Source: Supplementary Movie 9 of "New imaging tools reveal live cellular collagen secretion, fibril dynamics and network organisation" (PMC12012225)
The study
The authors make a fluorescent type I collagen chain, mNG-Col1α2 (mNeonGreen in place of the N-propeptide), express it in cultured human cells, and film its transport inside the cell, its secretion and its assembly into fibrils outside.

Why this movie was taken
It is a second example of collagen carriers filmed together with microtubules in live Saos-2 osteosarcoma cells; no drug treatment is mentioned. Green is mNG-Col1α2, which labels collagen carriers (vesicles). White is microtubules, stained with SiR-tubulin. The red marks are an analysis overlay, not fluorescence: circles are objects detected by TrackMate software and red lines are their tracks. Single panel, probably Airyscan confocal at 37 °C. Frames are 1.63 s apart, 30 frames, about 47 s in all. The white scale bar has no printed length, and none is stated for this movie.

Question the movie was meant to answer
How do collagen carriers behave over time in Saos-2 cells, and how do their positions and paths relate to the microtubules, if at all?

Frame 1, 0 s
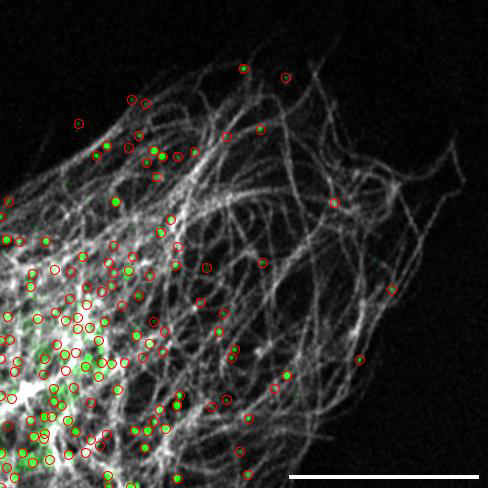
Saos-2 cells are osteoblast-like and make type I collagen, whose α1 and α2 chains fold into a trimer in the ER, pass through the Golgi and leave in membrane carriers for secretion. In many cells, kinesin and dynein haul such carriers along microtubules, in runs broken by pauses and reversals. The movie asks whether mNG-Col1α2 carriers behave this way here; the label alone cannot tell ER-to-Golgi carriers from post-Golgi carriers or ones bound for lysosomes.

The cell is already loaded with collagen cargo. Carriers crowd the dense, bright part of the microtubule array, where hazier mNG-Col1α2 signal between them is probably ER or Golgi. From there, microtubules fan into the thin outer region, bending and looping near the cell margin, and carriers become sparse, though a few have reached the edge. Many peripheral carriers sit on or beside a filament, while others lie in gaps. In the crowded interior, overlap with microtubules is almost unavoidable, so the sparse periphery is the better test. A few faint detections beyond the visible array could be carriers in microtubule-poor cytoplasm, material outside the cell or false detections. No tracks exist yet, so position hints at association but says nothing about transport.

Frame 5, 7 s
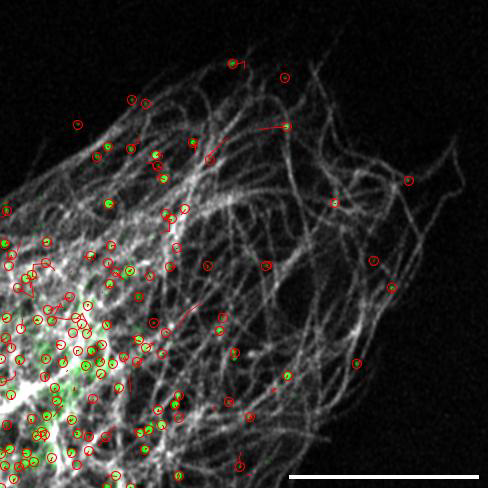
The first tracks show directed transport by a minority of collagen carriers, in both directions, while most stay nearly in place. In the sparse periphery, one carrier barely moves for about 3 s, then advances toward the cell margin along a filament. Another runs inward along the thick bundle for about 3 s and then stops. A third also runs quickly inward along a microtubule and is lost beside a stationary carrier; fusion, overlap or a focus change could each explain this. Such straight, filament-aligned runs with abrupt stops suggest motors engaging and releasing, probably kinesin outward and dynein inward, though neither the motors nor microtubule polarity is labelled.

Many carriers that sit on filaments only jiggle, so contact alone does not mean transport; they may be tethered or paused. In the crowded interior, zigzag tracks could reflect mislinked neighbours. The faint spots beyond the array persist in place, making random noise less likely.

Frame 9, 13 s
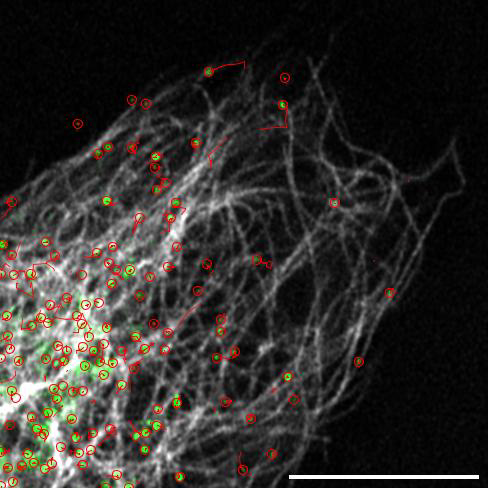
Collagen carriers keep moving in bouts, and one now appears to change microtubules. The carrier that ran outward had reached a crossing. It then turns almost at a right angle, advances toward the margin beside the intersecting filament, mostly between 8 and 10 s, and stalls where that filament bends over into an arch leading back toward the main fan. Such turns are known where motor-driven cargo meets intersecting microtubules, so motors probably engaged the second filament. That filament also shifts and straightens, however, and may have carried it partway.

Near the edge, another carrier glides steadily inward along a margin-hugging microtubule through the whole interval, a sustained run that fits probable dynein transport. Deeper in the array, one track heads inward and then back outward within about 5 s, suggesting reversal, though crowding makes mislinking possible.

Most other peripheral carriers only jiggle, and the faint spots beyond the array stay almost fixed, as material stuck outside the cell would. The carrier stopped on the bundle loses its detection, which does not show secretion.

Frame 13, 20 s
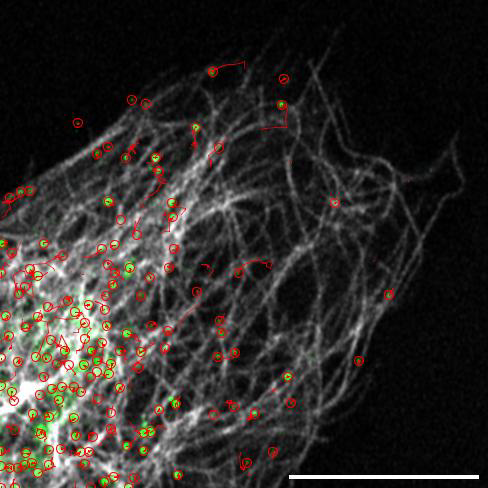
Runs and pauses continue, and one bundle now appears to serve several carriers in succession. Along the margin bundle, three carriers have followed one another out from the cell interior, advancing toward the periphery in short steps. Kinesin working on a shared track could produce this file, although sliding of the bundle or one stretched carrier resolved as several spots could look similar. Traffic is still two-way. One peripheral carrier curves steadily inward for about 5 s and then slows, while another moves toward the margin between about 15 and 18 s and then halts.

Both runners from the last interval are now parked. The margin-hugging one jitters in place. The one that turned stays put while the shaft of its filament bows to the side, but a fainter arch from the main fan still reaches it, near the top of the bowed filament. It may therefore still be bound to a microtubule where the two meet, or be held by cortical material. The carrier lost on the thick bundle may be detected again slightly outward, which would further argue against its having been secreted.

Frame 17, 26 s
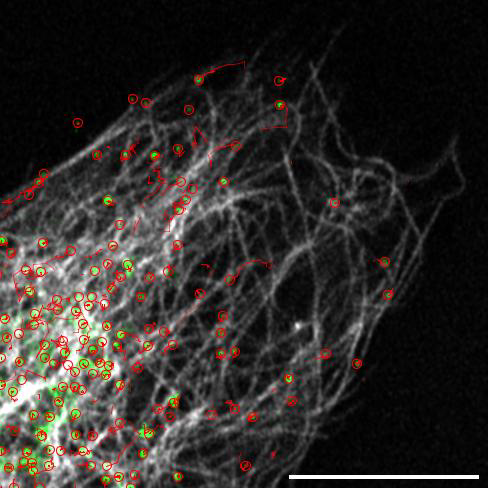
Pauses turn out to be temporary for some collagen carriers, so a stationary carrier is not necessarily at its destination. The margin-hugging carrier, which I called parked, makes another inward step along the same microtubule early in this interval, then stops again. A carrier beside the main outward fan moves toward the margin after 23 s, following its curved filaments. Both fit motors re-engaging after a pause, although a near-identical image at 21 and 23 s makes speeds and pauses there unreliable.

On the margin bundle, the carriers advance first, then shift back and forth, so the outward file has become uneven. The carrier that curved inward in the last interval has slipped slightly farther inward along its bundle.

Microtubules are also moving: a bright tubulin spot travels outward in the periphery with no carrier detected on it, perhaps a curled end or a buckled segment. Most peripheral carriers, including the one that turned, barely move. A carrier that first appears near a filament junction at 24 s may have come into focus, so its origin is unknown.

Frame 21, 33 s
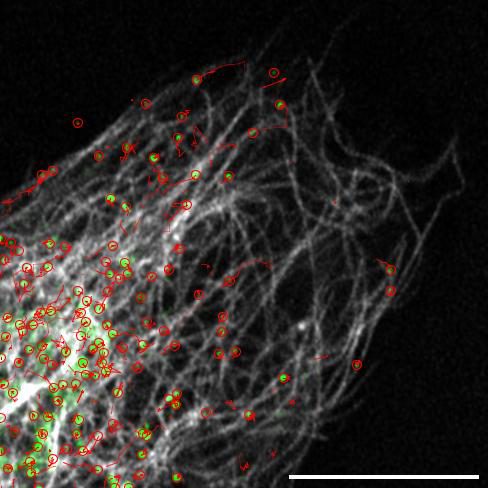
One collagen carrier reverses while outward transport resumes for a few others in short steps. The carrier that curved inward keeps slipping inward until 29 s, then moves back outward along the same bundle from 31 s. Dynein giving way to kinesin would fit, although the bundle may also be shifting. The two leading carriers on the margin bundle regain ground after 29 s, while the third is no longer detected. Along the main outward fan, one carrier advances until about 29 s, waits, then moves slightly again. The fan runner from the last interval drops out after 28 s, and a carrier appears farther outward along its path at 31 s. It may be the same carrier, but no track joins them.

Beyond the array tip, a faint spot appears to jump inward by 28 s and is lost by 31 s; a spot is detected near the starting place again at 33 s. One object may have gone and returned, or two may have been linked as one, so this does not show that the spot was free to move.

Deeper in, a bright carrier and its hazy tail become separate detections by 31 s, and a peripheral clump resolves into three spots by 33 s. Either could be fission or overlapping carriers drifting apart. The margin-hugging carrier and the one that turned remain nearly still.

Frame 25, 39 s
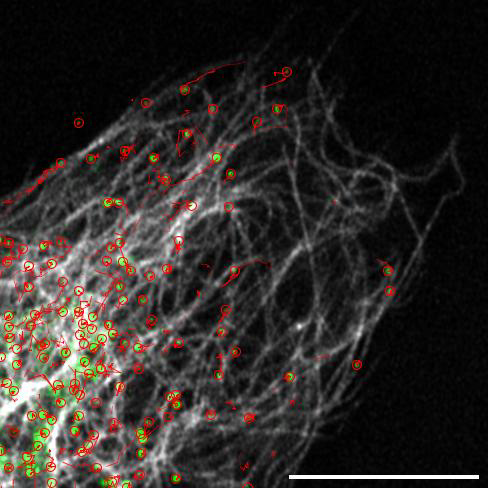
Opposing transport continues, and the carrier that reversed keeps retracing its inward path. It steps back outward along the same microtubule bundle, regaining by 39 s most of what it lost after 20 s, which favours a real change of direction over a brief jitter. Dynein may have handed over to kinesin, though the bundle may also have shifted. On the main outward fan, the carrier that had been waiting advances throughout the interval, fastest after 37 s, while the margin-hugging carrier takes another inward step until about 37 s and stops.

On the margin bundle, one of the two detections disappears at 36 s; the remaining carrier moves outward afterward, perhaps the trailing one reaching its partner's former position. In the periphery, a carrier still until 36 s moves sideways along a short filament among the crossing ones, so new runs need not point directly toward or away from the margin.

Two carriers nearer the interior draw side by side but remain separate detections, so fusion is not shown. A faint spot beyond the array shifts outward after 36 s, which suggests it is not fixed material if the detections are one object. The carrier that turned only slips slightly.

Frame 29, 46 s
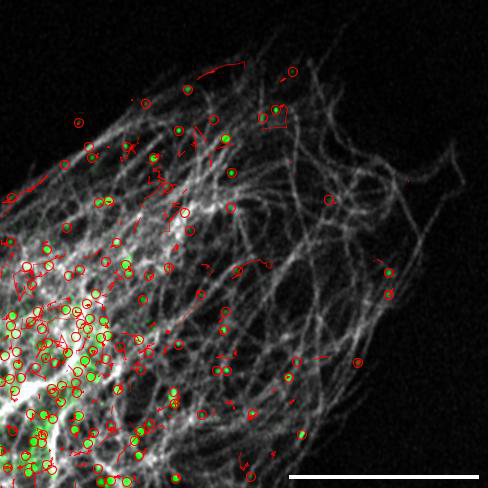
The margin bundle again carries a file of collagen carriers outward, and its members now move independently. The leader advances steadily from 39 to 46 s; a follower detected at 41 s stays nearly still until 44 s, then steps outward, and a third is detected behind them by 46 s. The widening and closing gaps weaken whole-bundle sliding and favour separate motor engagement, probably by kinesin, although neighbouring microtubules could slide independently.

The main-fan carrier advances until about 42 s and halts, while another on a bright bundle moves a little inward over the same period and stops. In the periphery, a second carrier that had barely moved from the start runs sideways between 44 and 46 s and halts beside the one that made a similar run after 36 s. Converging filaments may route both to one place, but they remain two detections. The side-by-side pair deeper in becomes one detection at 41 s but is two again at 42 s, consistent with close apposition without fusion.

A carrier appears abruptly near the lower margin at 42 s, probably coming into focus, then shifts along nearby filaments. Most peripheral carriers still barely move. The sequence supports intermittent, two-way, microtubule-associated transport, but microtubule dependence is not tested in this movie and secretion is not shown.

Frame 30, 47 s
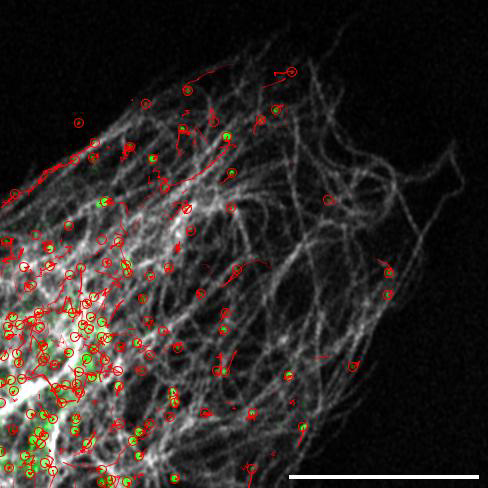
Collagen carriers keep advancing outward along the margin bundle in this last short interval. All three move toward the periphery but by different amounts, the middle one farthest, so the lead gap narrows and the rear one widens. Separate motors, probably kinesin, explain this better than the bundle sliding as a unit, though one step is a short test.

Near the lower margin, two carriers make similar steps in the same direction; local cytoplasm or filament movement could have carried both. The close pair deeper in draws together and is counted once, but two lobes of mNG-Col1α2 signal remain, so fusion is still not shown. Most other peripheral carriers stay put. On the thick inner bundle, a detection returns where a stationary carrier had sat until 37 s, so it is probably that carrier found again rather than a new arrival. The longer track lines include earlier movement, not sudden runs.

Over 47 s, carriers show brief, two-way runs along microtubules between long pauses. This movie cannot test dependence, because its microtubules were left intact.

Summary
Saos-2 cells move collagen through the ER and Golgi in membrane carriers, which in many cells kinesin and dynein haul along microtubules. Here, mNG-Col1α2 carriers crowd the dense inner microtubule array and thin out toward the margin. A minority run while most jiggle in place.

By 7 s, carriers had run both inward and outward along filaments. By 13 s, one had turned at a crossing and stalled, and another was gliding inward along the cell margin. From about 16 s, the margin bundle carried several carriers outward in succession, and three were advancing by different amounts at 46–47 s. Pauses could end: the margin-hugging carrier stepped inward again after 20 s and between 33 and 37 s, and a carrier on the main fan advanced, waited and resumed between 23 and 42 s. A carrier that moved inward until 29 s retraced its path outward from 31 s. Two neighbours, both nearly still at first, made similar sideways runs after 36 s and after 44 s and ended side by side. Motors engaging and releasing probably explain these bouts, but no motor was labelled. No secretion was shown. Times assume 1.63 s per frame; the file's match to that caption is not certain, so intervals are provisional but the order is not.

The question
The movie answers this partly. Carriers behave intermittently: brief, two-way runs separate long pauses, and many barely move in 47 s. In the sparse periphery, runs often follow visible microtubules: the early runs and the turn (0–13 s), the margin bundle (16–47 s), the main fan (23–42 s) and the reversal (15–39 s). Position alone predicts little, because many carriers on filaments stay put and others lie in gaps.

Dependence on microtubules is untested here. In the same study's companion Saos-2 movies, about half of the carriers followed for at least 6 s moved more than 1 µm with the array intact, against about a tenth after colchicine. That supports dependence, though it compares one movie of each. Moving filaments may carry some cargo, and chance overlap and mislinked tracks make the crowded interior unreliable. The label also cannot separate secretory carriers from those bound for lysosomes.

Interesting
1. *One bundle carries successive carriers outward.* From about 16 s, the margin bundle may act as a preferred route, perhaps through stable or modified tubulin; in COS cells, kinesin-1 favours microtubules marked by acetylation and detyrosination [PMC2749942]. The repeated traffic is fairly sure; preference is a guess from one bundle. Longer movies, followed by staining the same cell for acetylated or detyrosinated tubulin, would test it.

2. *A stalled carrier stays put while its filament bows.* After turning by 13 s, it stopped where the filament bent into an arch, and stayed nearly still as the shaft bowed aside by 20 s. The arch still reached it then, so it may remain bound at a microtubule junction; cortical actin could also hold it. I am moderately sure of the geometry and unsure of the cause. Actin co-imaging, with and without latrunculin, would help.

3. *Faint spots beyond the visible array differ.* One stays almost fixed for 47 s, while another appears to jump near 28 s, is found near its start at 33 s and shifts outward after 36 s. The first could be deposited collagen and the second a carrier in thin cytoplasm, or two objects linked as one. Confidence is low. A membrane marker, plus surface quenching or antibody labelling without permeabilisation, would separate inside from outside.

